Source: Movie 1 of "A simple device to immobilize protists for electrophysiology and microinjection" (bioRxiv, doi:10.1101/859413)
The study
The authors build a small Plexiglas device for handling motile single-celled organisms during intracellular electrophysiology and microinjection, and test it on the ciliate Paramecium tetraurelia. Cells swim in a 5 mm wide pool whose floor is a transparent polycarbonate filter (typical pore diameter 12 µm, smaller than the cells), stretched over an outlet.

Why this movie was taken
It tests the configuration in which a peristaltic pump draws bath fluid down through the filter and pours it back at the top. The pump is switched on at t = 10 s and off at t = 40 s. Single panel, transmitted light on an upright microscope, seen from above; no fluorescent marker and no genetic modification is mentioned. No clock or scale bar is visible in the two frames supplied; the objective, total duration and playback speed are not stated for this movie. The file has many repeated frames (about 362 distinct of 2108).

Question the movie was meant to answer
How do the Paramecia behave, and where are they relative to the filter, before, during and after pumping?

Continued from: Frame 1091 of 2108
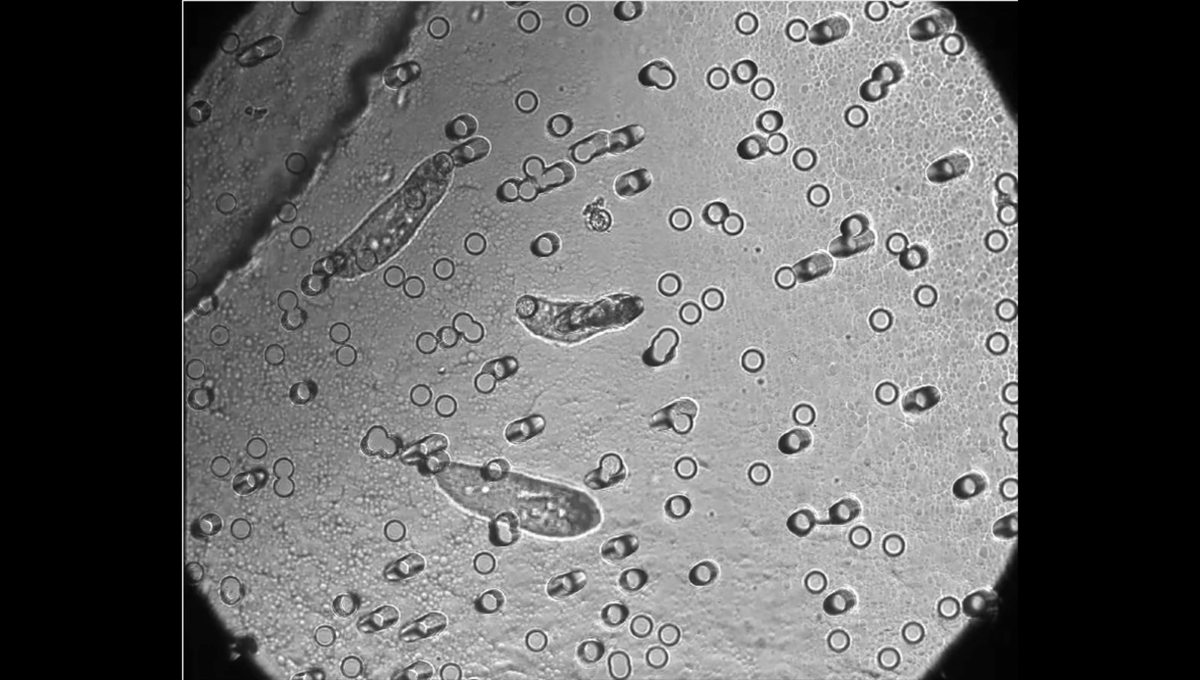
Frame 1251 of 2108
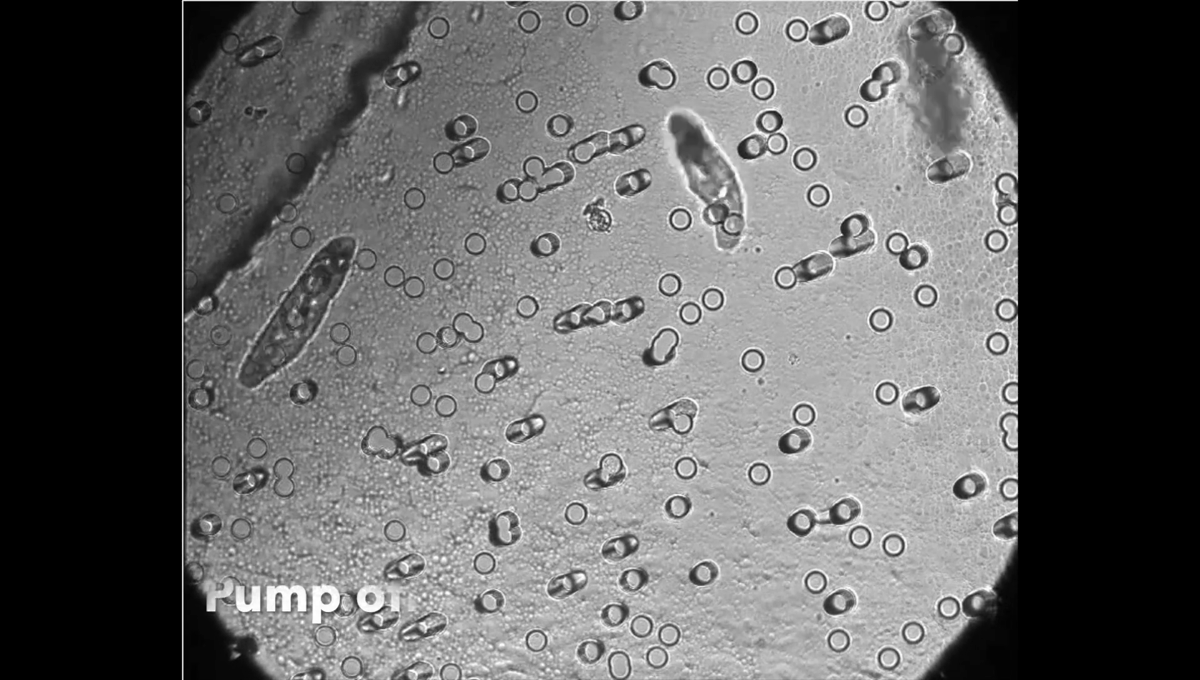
When the flow stops, both held Paramecia come free and swim off, which indicates that suction rather than adhesion was holding them. They stay anchored until the filter's last pump pulse dies away, at about 40.5-41 s. Within about half a second, as the "Pump off" caption begins to appear, each leaves its pores. The edge cell slides away along its own axis beside the dark edge. The curved cell lifts its anchored end, straightens, swings off the merged pores and moves toward the upper margin, tilted so that only part of it is in focus. Both can be followed without a break, so the motility belongs to the cells that had been held.

The curved cell loses its bend within about half a second, so that deformation was probably elastic, imposed by suction and not by damage. Both released cells look intact. A third cell enters as a blurred shadow above the floor just as they leave.

Before release, the plump cell had turned away from its pore cluster and left the field, and another cell only crossed the margin, so capture stayed selective while the pump ran.

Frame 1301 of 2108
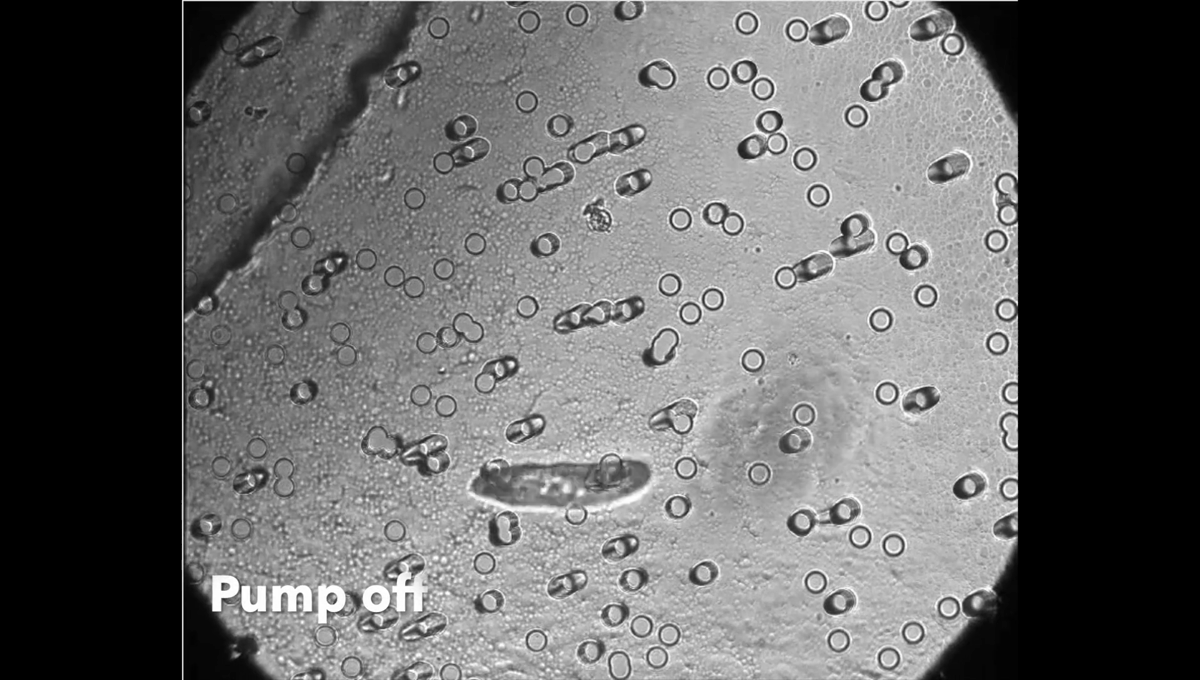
Without suction, both released Paramecia swim freely, one along the filter and one up away from it, so being held has not abolished their motility. The former edge cell slides along its own long axis beside the dark edge, reaching about 0.3 mm/s, and leaves the field. The formerly curved cell, now straight, swings with one end near the paired pores, as in a Paramecium's avoiding reaction. It then moves off, foreshortens and fades into a broad, faint shadow, as expected if ciliary thrust carries it upward out of focus. A third cell passes the far margin as a blurred shadow and goes.

Late in the interval a cell enters along the floor close to where the edge cell left half a second earlier, so it is probably the same cell returning. It covers about one and a half body lengths in 0.4 s, roughly 0.4-0.5 mm/s if playback is real time, turns by about 25° and is slowing at the end. It looks intact and slides over pores that the pump would have drawn through, so contact with the filter alone does not capture it.

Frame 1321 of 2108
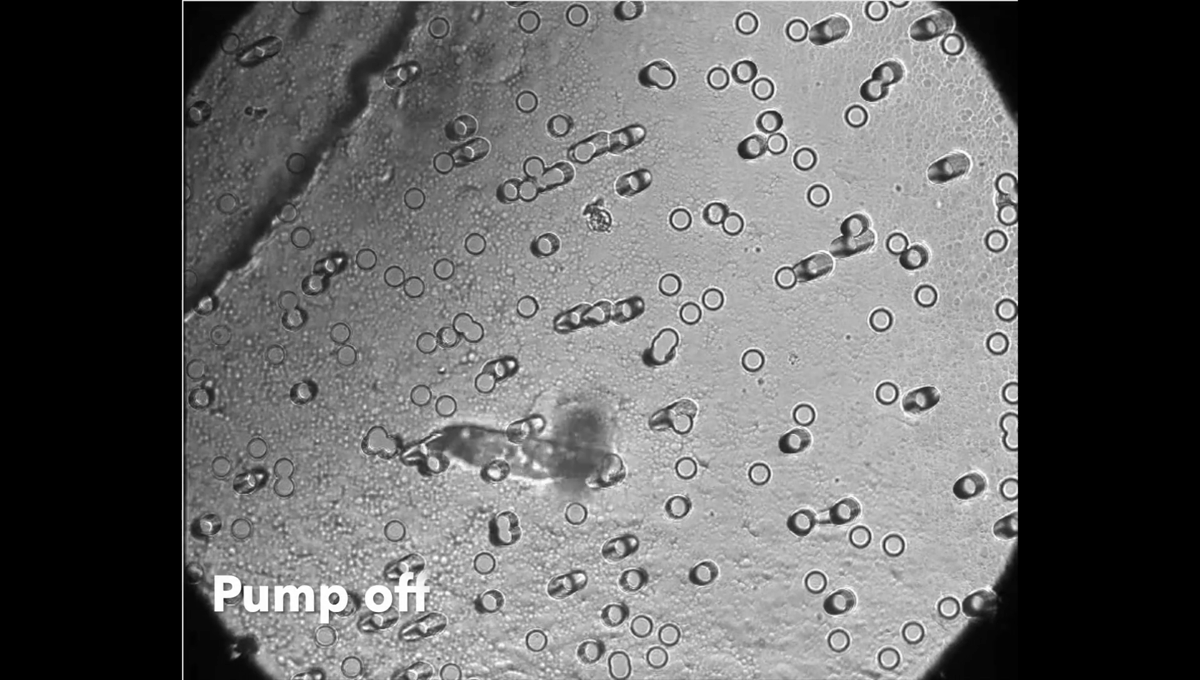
The Paramecium on the filter almost stops without suction, then darts backward, so the pause is reversible. It turns by roughly 15° and creeps about a fifth of a body length for half a second, then shifts some 40% of its length along its own axis in the last few frames. The dart runs opposite to the direction in which it had swum in, so if it entered front end first, this is a ciliary reversal rather than a forward escape. A short standstill alone therefore does not prove suction. In Paramecium, touching a surface can quiet cilia (thigmotaxis; PMC8208649), probably the cause here, though weak residual inflow is possible.

Above it, the shadow of the formerly curved cell contracts, darkens and moves over the first, so that cell is probably swimming down again or tilting end-on. The dart coincides with its arrival, so touch or disturbed water might have triggered it. A third cell crosses the margin near the caption, and a very broad shadow, of a cell much higher up, appears over the dark edge. Active swimming thus continues at several heights.

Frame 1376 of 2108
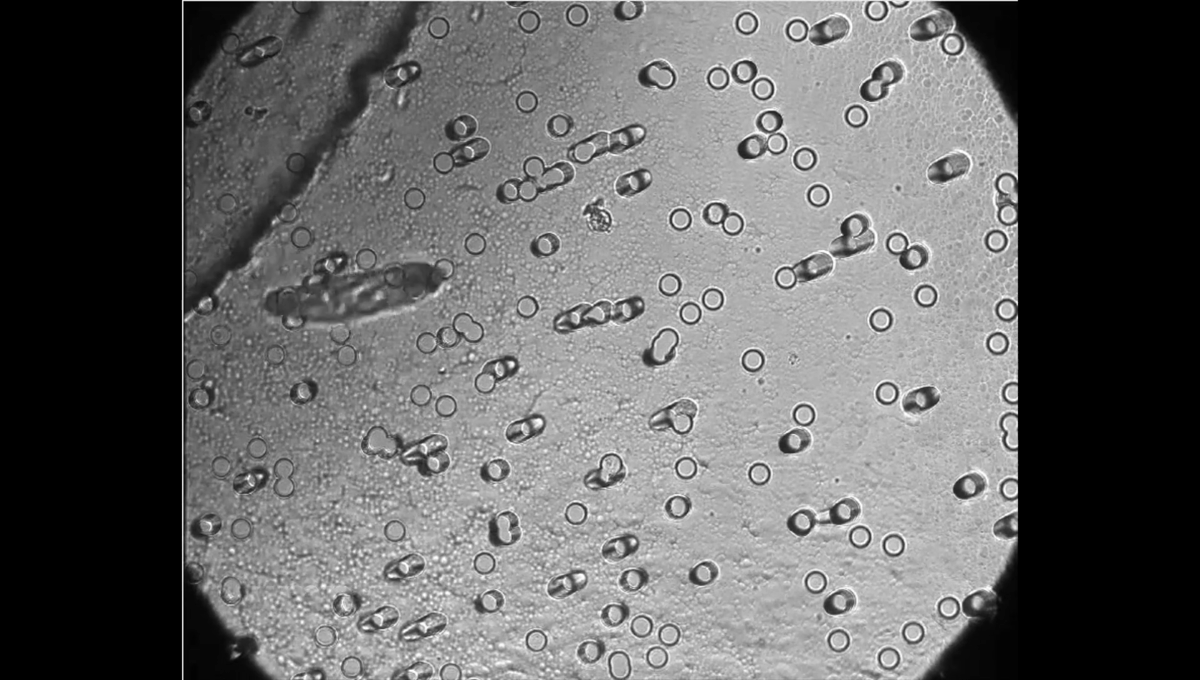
The cell on the filter makes a complete avoiding reaction, which shows that its cilia can still reverse and recover without suction. It turns by about 30° and edges forward, then backs up by about a third of a body length and further, swings through some 110° in about 0.4 s, and swims off in the new direction with its paler, narrower end leading. That end is therefore probably the front. In Paramecium the posterior stays nearly still while the anterior swings round (PMC8208649), after calcium entry has briefly reversed the beat. The darker rear blurs during the swing, so the cell probably tilts off the floor.

The second cell comes partly into focus and moves away to the margin, so the large turn does not need close contact with it. A much higher cell crosses beside the dark edge as a broad shadow, at roughly 0.6 mm/s.

The turning cell reaches the dark edge, crosses it until only its rear is clear, then backs out and lies beside it, turned by a further 40-50°, a second reversal within half a second of the first. It crosses the pores freely and looks intact.

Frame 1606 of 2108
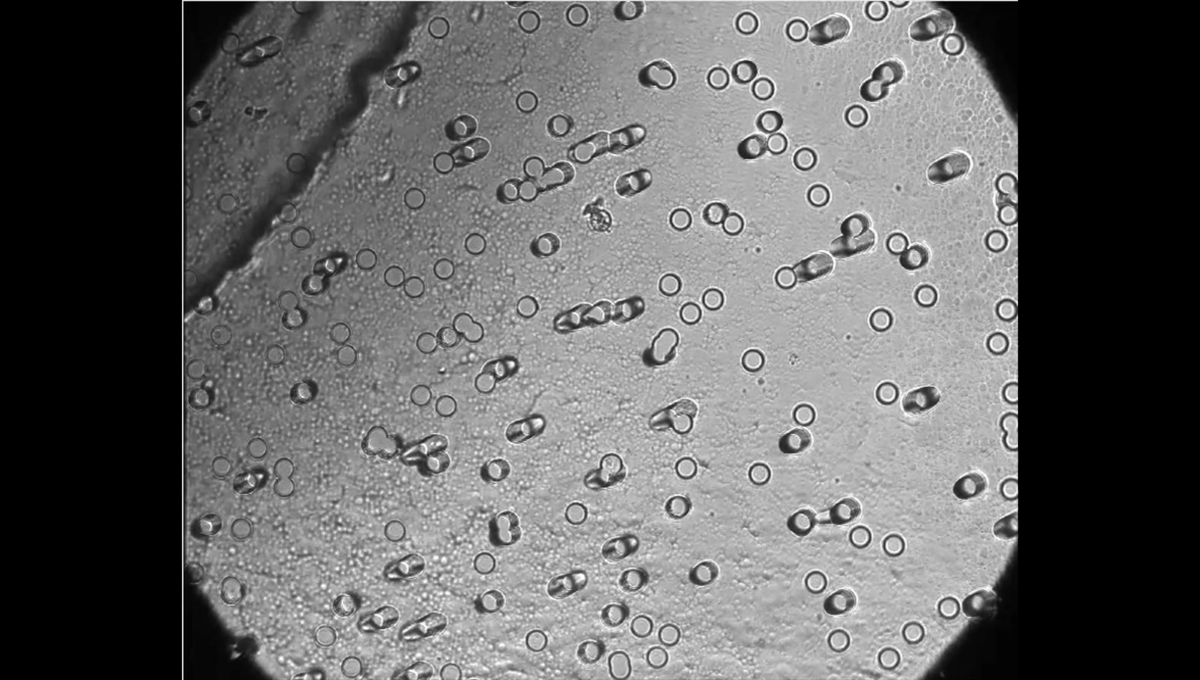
Without suction, the last Paramecium leaves the filter within about 1.5 s, and its exit can be followed. Beside the dark edge the cell foreshortens to a dark, round spot, so it turns nearly end-on and lifts off the floor. It moves over the filter as a blurred shape, goes back toward the edge and turns end-on again. It then comes down sharply focused, turned so that it points across the dark edge, and swims over that edge out of the field. It stops at no pore on the way. This repeated pitching up and down suggests ordinary searching with changes of ciliary stroke, not a cell still drawn to the floor.

No cell settles afterwards, yet the water above is not empty. A blurred cell crosses near the upper margin moments later, another shows briefly beyond the dark edge, a broad faint shadow drifts along the upper part of the field for about 2 s, and one cell touches the lower margin. Cells are thus again mostly above the focal plane, as before pumping, while the pores stay free of any held cell. This supports reversible, flow-dependent holding.

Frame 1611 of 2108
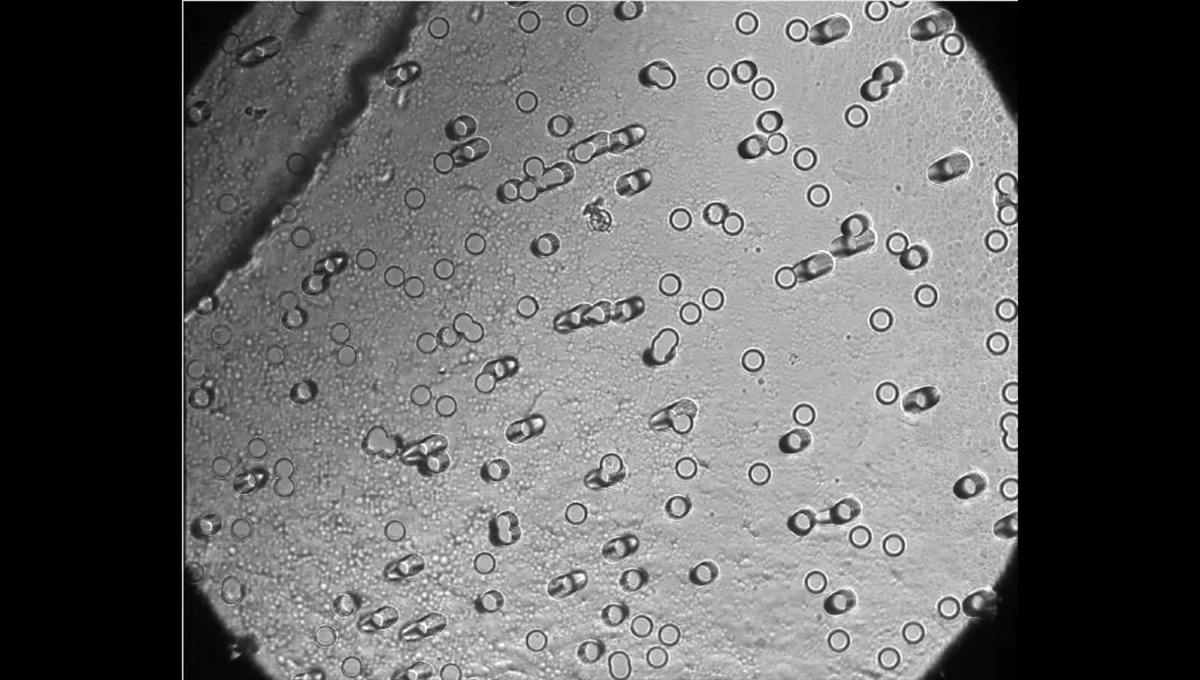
No Paramecium returns to the floor over these five frames, but one is probably arriving in the water above. The pores stay uncovered, including those that had held the edge cell and the curved cell during pumping, and they stay sharp. Late in the interval a faint, soft shadow about as wide as a cell is long enters at the margin beneath the dark edge.

The interval lasts only about 0.2 s if playback is real time, and even a cell at its top speed of about a millimetre per second would cover less than two body lengths. The continued absence of cells on the floor therefore adds little to the evidence for release. The shadow fits a cell swimming freely well above the focal plane, with no suction to bring it down, although its path and ciliary beat cannot yet be judged.

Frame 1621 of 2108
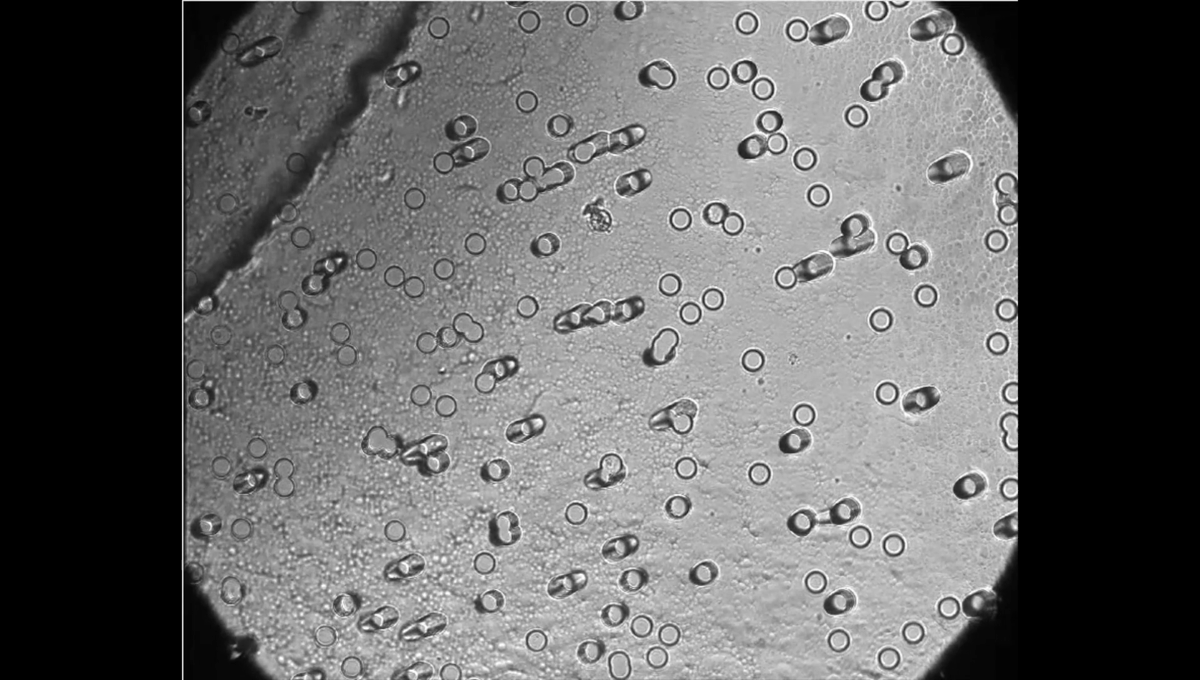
A Paramecium swims right across the field in the water above the filter, which shows directly where a free cell is when the floor looks bare. Its broad, soft shadow travels diagonally from the margin beneath the dark edge to the opposite side within these ten frames, about 0.3 s if playback is real time. The speed is roughly 1 mm/s, at the fast end of normal forward swimming, and the path is nearly straight, so the cilia are probably beating steadily with no reversal. A moving, cell-sized shadow rules out flicker in the illumination.

The pores beneath stay sharp, in place and fully exposed, and no outline comes into focus, so the cell is well above the floor and nothing draws it down. This contrasts with the pumping period, when shadows sometimes sharpened into cells on the filter. Whether this is one of the released cells is unknown.

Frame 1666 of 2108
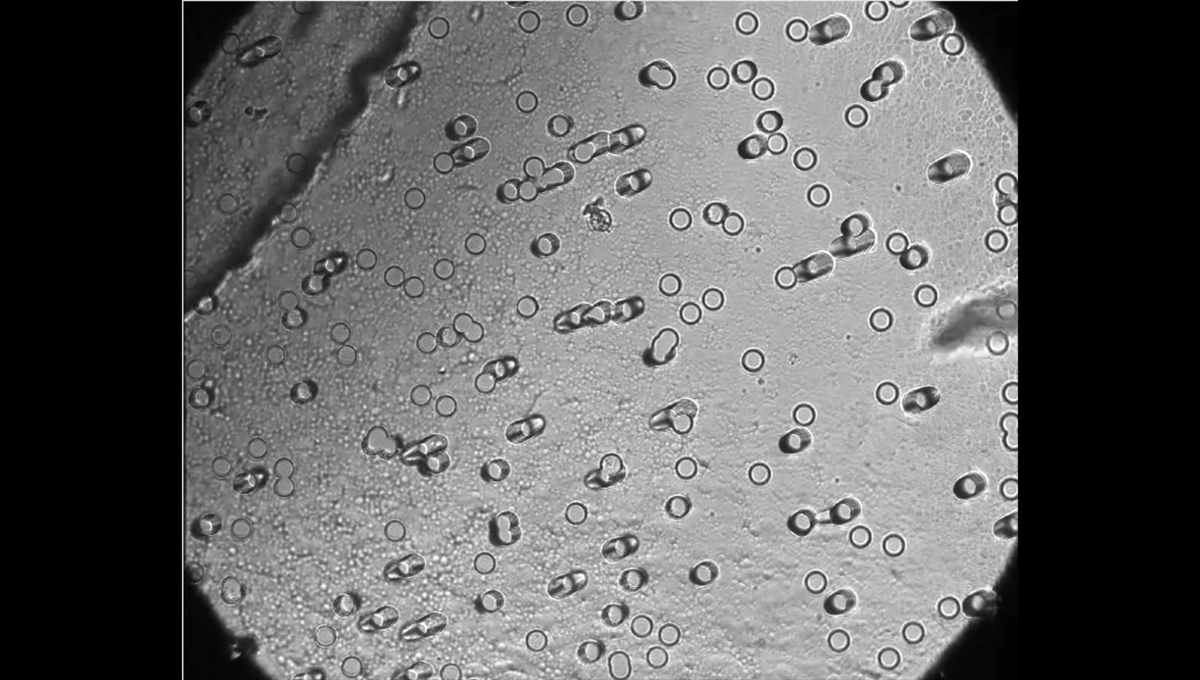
A Paramecium swims back into the filter region without suction, which shows that at least one cell is still moving in the pool after pumping. The filter stays bare for most of the interval, then the narrower end and part of the body of one cell appear at the margin opposite the dark edge. About four pore diameters of it, roughly 50 µm, come into view within seven frames. That means at least about 0.2 mm/s if playback is real time, well within the range of ciliary swimming. Whether it was one of the held cells is unknown.

The body is soft-edged while the pores beneath stay sharp and partly visible through it, so the cell probably lies slightly above the floor. A pale fuzzy fringe surrounds it, about as wide as cilia are long (roughly 10 µm), and may be beating cilia, though defocus would also make a halo. Which end leads is uncertain, and one view cannot show whether it will cross, touch down or turn.

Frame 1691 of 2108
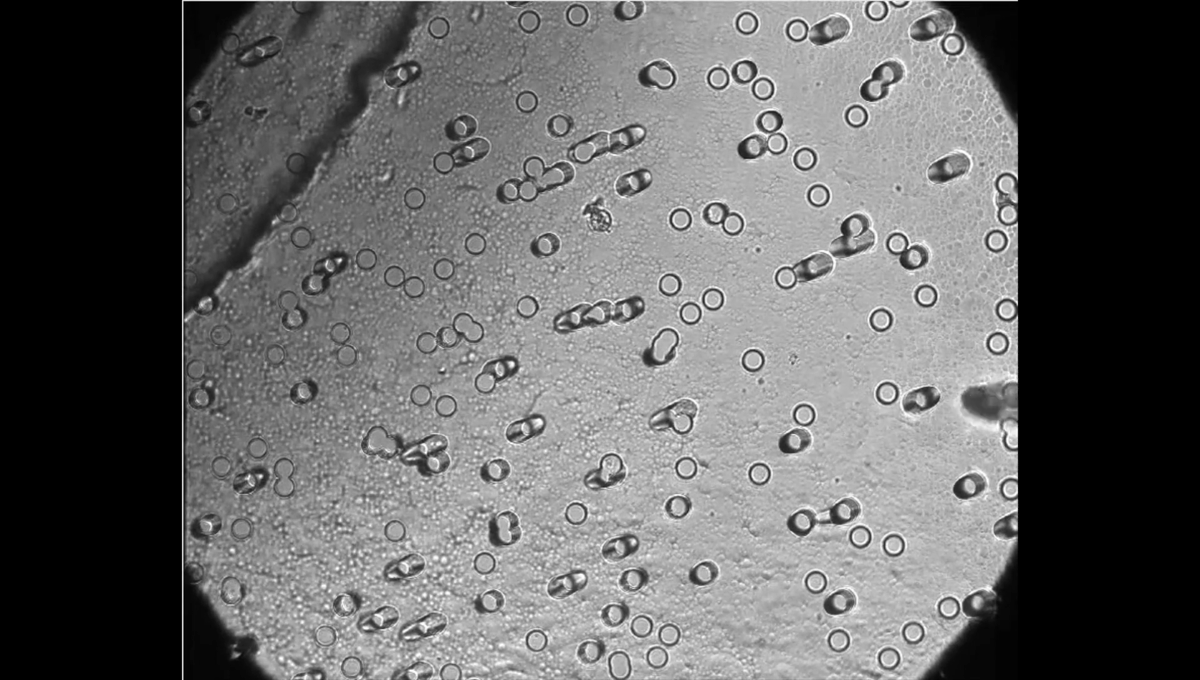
The Paramecium probably performs a complete avoiding reaction, which shows that at least this cell's membrane-to-cilia control works after pumping. It swims in with its paler end leading at roughly 0.4 mm/s if playback is real time, so that end is probably anterior, settling the doubt in the previous note. It turns by some 30°, then backs up by about half a body length or more. In Paramecium, this backing occurs when depolarisation opens ciliary calcium channels and reverses the beat until calcium is cleared.

Next the cell foreshortens to less than half its length and blurs while still inside the field, so it tips up off the floor as it turns. In the following view only its dark rear end remains at the margin, now pointing back into the field. Probably the anterior swung through about 150° or more around this rear end within about 0.3 s, partly out of the plane of the filter, so the full angle cannot be measured. Contact with the floor, or spontaneous depolarisation, might have triggered the reversal. The pores it crosses do not hold it, and its outline stays intact until it tips up.

